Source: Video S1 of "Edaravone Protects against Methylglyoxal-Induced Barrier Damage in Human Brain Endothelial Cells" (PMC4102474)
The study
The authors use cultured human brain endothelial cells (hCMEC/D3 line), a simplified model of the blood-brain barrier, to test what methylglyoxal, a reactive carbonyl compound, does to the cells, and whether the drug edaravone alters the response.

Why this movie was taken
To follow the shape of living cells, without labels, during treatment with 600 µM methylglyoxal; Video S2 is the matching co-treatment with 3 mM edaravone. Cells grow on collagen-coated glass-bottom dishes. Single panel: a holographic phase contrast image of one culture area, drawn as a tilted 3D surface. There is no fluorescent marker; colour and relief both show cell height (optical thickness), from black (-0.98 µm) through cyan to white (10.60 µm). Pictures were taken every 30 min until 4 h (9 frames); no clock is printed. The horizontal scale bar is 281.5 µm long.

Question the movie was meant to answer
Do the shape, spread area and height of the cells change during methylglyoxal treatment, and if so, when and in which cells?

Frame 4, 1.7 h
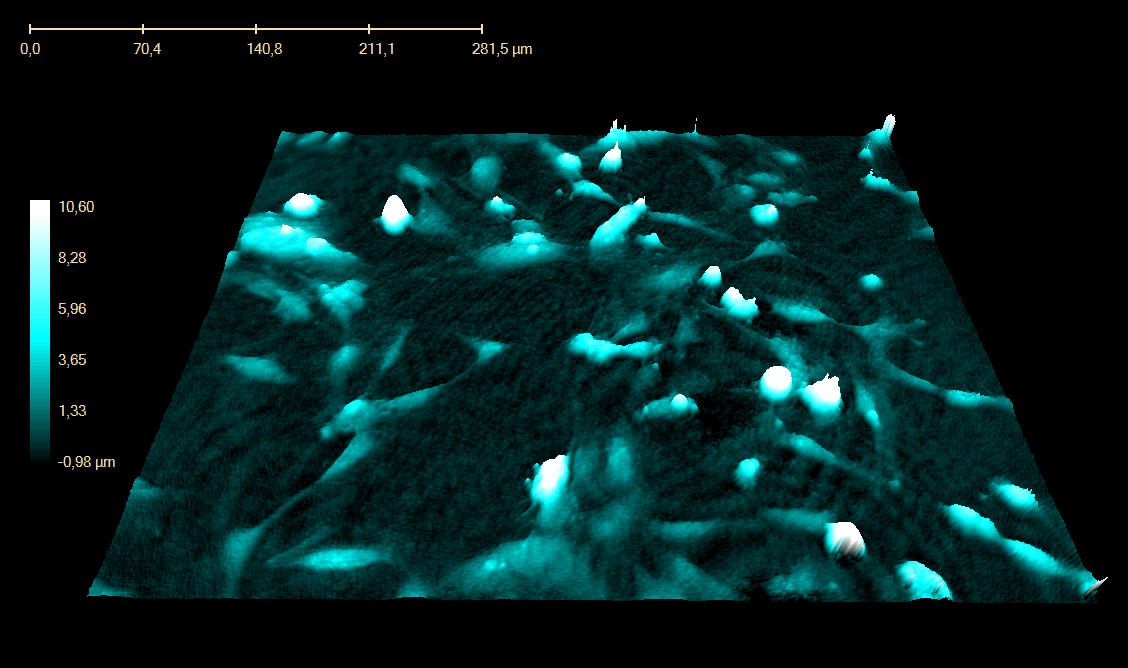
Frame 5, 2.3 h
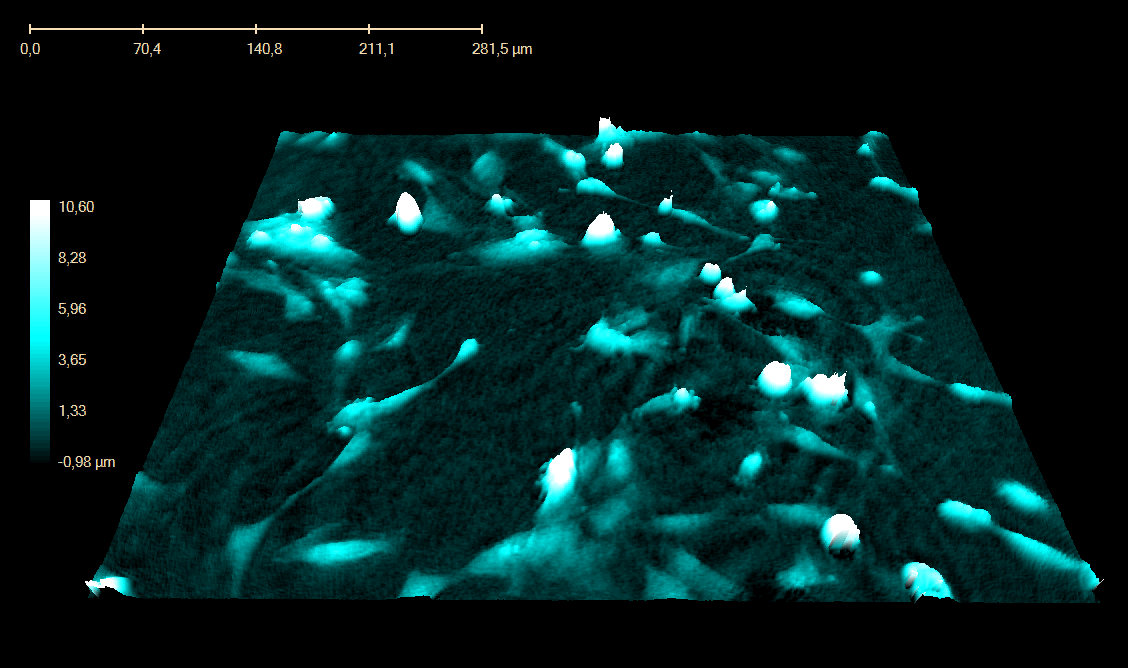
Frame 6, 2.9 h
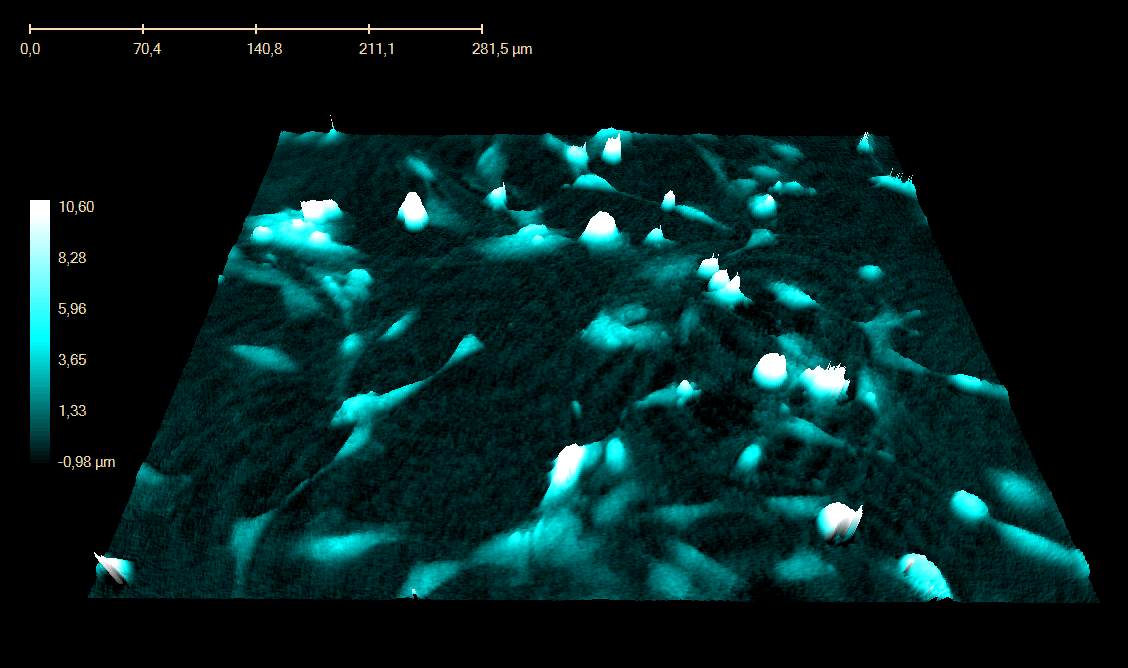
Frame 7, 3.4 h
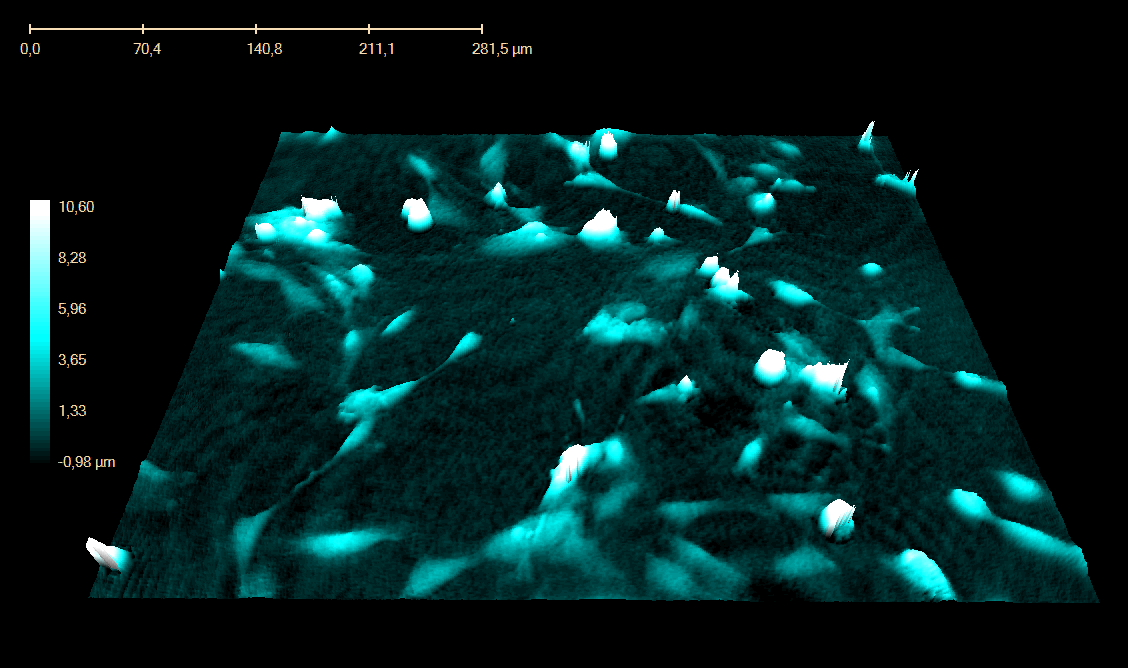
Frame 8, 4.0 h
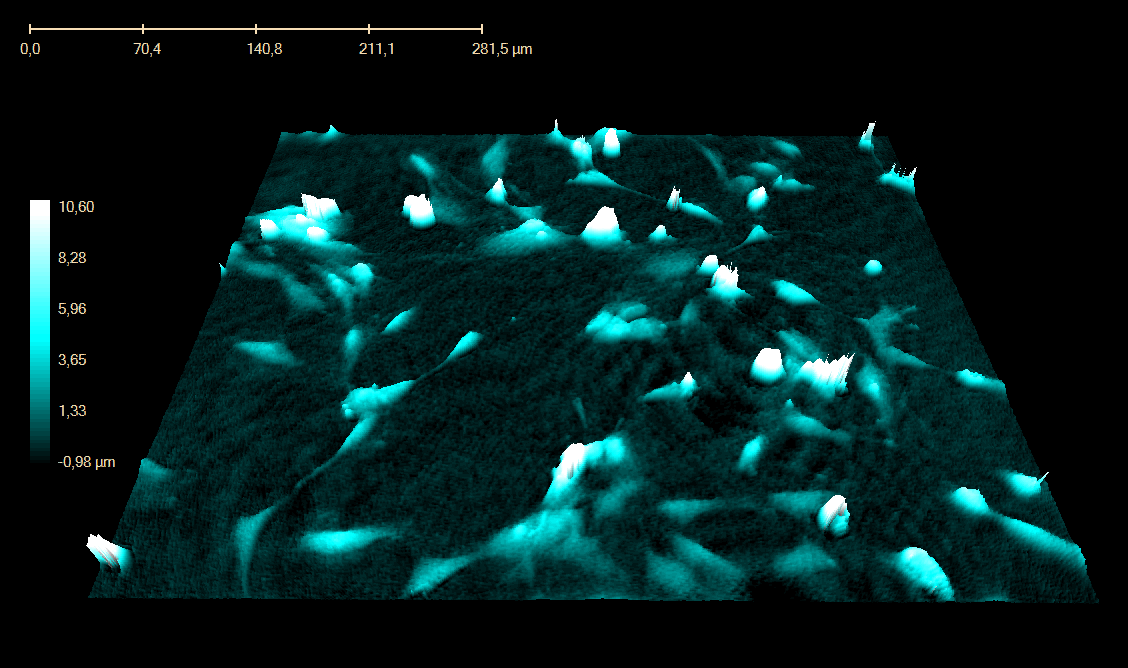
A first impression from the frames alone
Two different end shapes: convex domes and concave tents or branched cells. Seen: some cells become smooth convex domes. Others, from frame 4, become small peaked bodies with concave flanks and long thin processes (two near the upper middle), and one low cell at the upper right becomes star-shaped with several branches. These tented and branched cells persist to frame 8 without becoming domes. Established knowledge: domes fit adhesion release under cortical tension, whereas branched shapes can arise when lamellae collapse around retained adhesions, including when Rho-kinase or myosin activity is low. Inference: the same exposure may produce two mechanical outcomes, not one contraction seen at different stages.

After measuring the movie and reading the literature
Domes and tapered cells: two responses not shown
In one field of brain endothelial cells exposed to methylglyoxal, some cells end as tall domes and others as low, tapered bodies with thin tails, but the heights give no evidence of two separate groups and one of five tapered or branched cells followed went on to become tall, so a single graded retraction is the simpler reading.

The first reader saw two end shapes in methylglyoxal-treated brain endothelial cells and proposed two mechanical outcomes. The shapes are present. Two outcomes are not shown, and the mechanism cannot be tested here: no myosin, Rho-kinase or adhesion signal, no frames past 4 h and no second treated field.

Several low, spread cells pull in to tapered bodies with thin tails from frames 3-5. The rims of two that I measured steepen three- to four-fold while quiet cells and background do not, so focus did not reveal them. Thin processes rise from 3 to 15 and stay at 0-5 in the edaravone movie. The upper-right star is a low cell abutting another spindle; its prong sites are faint at frame 2 and its height never changes.

Of five tapered or branched cells followed by hand, four kept their form to the end. One, T3, rose from 2.6 µm through a tailed tent to 10 µm, so the claim that tents never turn tall fails for one of five. One dome came from an elongated cell that narrowed first. Seven of eight domes already peaked at 6 µm or more at frame 1, one of them borderline; all five tapered cells began at 3.2 µm or less. Most of the contrast therefore predates the movie.

Among 28 tracked cells starting below 5 µm, fold rise does not depend on starting height (median 1.41; 1.05 with edaravone), at three tracking radii, and one group fits the rises better than two. That favours a graded response. Against it, only 2 of the 28 passed 6.5 µm, leaving a gap up to 9.3 µm; both began just under 5 µm; and 32 of 73 eligible cells were lost, including most of the tents. Rank is also preserved in the protected movie, so the start-end correlation (rho 0.87) is weak evidence alone. The flank-shape index was inconclusive.

The source paper reports contraction and rounding, circles tall cells in Figure 6 while tapered cells stand uncircled in the same panel, and pools 12 cells in Figure 7. The nearest opened paper shows retraction fibres during rounding after partial de-adhesion, and poor rounding when Rho-kinase is blocked. Methylglyoxal-modified fibronectin weakens endothelial attachment. I infer one graded partial detachment at about 60%, with domes that were mainly tall beforehand next (20%) and two mechanisms (17%) not excluded. What remains new is small: tails beside domes in one methylglyoxal-treated field.

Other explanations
1. Two mechanical outcomes (rounding versus lamella collapse with low contractility): about 17%. For: 4 of 5 tapered or branched cells hold shape to 4 h; the star never rises; 6.5-9.3 µm gap in low-start cells. Against: T3, D2, one-component fits, no molecular readout.
2. Tall cells present before frame 1 (sick, mitotic or piled up) supply most domes, and tapering is the main treatment response: about 20% as the main explanation. For: 14 of 89 peaks exceed 6 µm at frame 1 in S1, 0 of 93 in S2; 7 of 8 followed domes started at 6 µm or more; only 2 of 28 tracked low cells became domes. Against: D2, D6, D8 and T3 rise strongly during the movie.
3. Display, focus or phase-unwrapping artefact: about 3%. Spikes and slanted sheets on domes are probably unwrapping errors and the tilt distorts flanks, but background and quiet cells are stable while tails appear.

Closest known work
PMC4102474 (source, opened): same movie; contraction and rounding reported, tails not discussed.
PMC10165398 (opened, passages; nearest): HeLa cells partly de-adhered by Accutase round up leaving retraction fibres; Rho-kinase inhibition leaves them larger in area, more elongated and lower. Same: tails as part of rounding, and low contractility as the alternative. Differs: enzyme, minutes, cell type. Left as new: only that tails appear beside domes in methylglyoxal-treated brain endothelium, in one field.
PMC2722710 (opened, passages): retinal endothelial cells attach and spread less on methylglyoxal-modified fibronectin, with lower FAK phosphorylation. Differs: pre-modified substrate, spread/not-spread score only.
PMC12154078 (opened, passages): 24 h methylglyoxal remodels and fragments actin in bEnd.3 cells; cites reduced area and raised thickness from earlier work. Differs: fixed actin images, no dome/tent comparison.
PMC6468687 (abstract opening only): holographic time-lapse of toxin-induced shape change, other agents.
No searched title or abstract opening described two end shapes under methylglyoxal.

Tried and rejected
Flank index: overlapping and clipped, so inconclusive. Watershed areas in crowded cells (D2, D5): unstable, not used. Box integrals as volume: rise in T2, T3 and T4, against the paper's unchanged volume, but boxes admit neighbours and spikes, so not interpreted. Focus change: rejected. Process count inflated by spikes beside tall cells: excluding zones near >6 µm changed frame 9 only from 16 to 15. Tracking bias: lost cells start slightly lower (median 2.69 v 3.13 µm, p 0.12), not significant but not excluded. My earlier wording that low-start final heights form a continuum was wrong above 6.5 µm and is withdrawn.

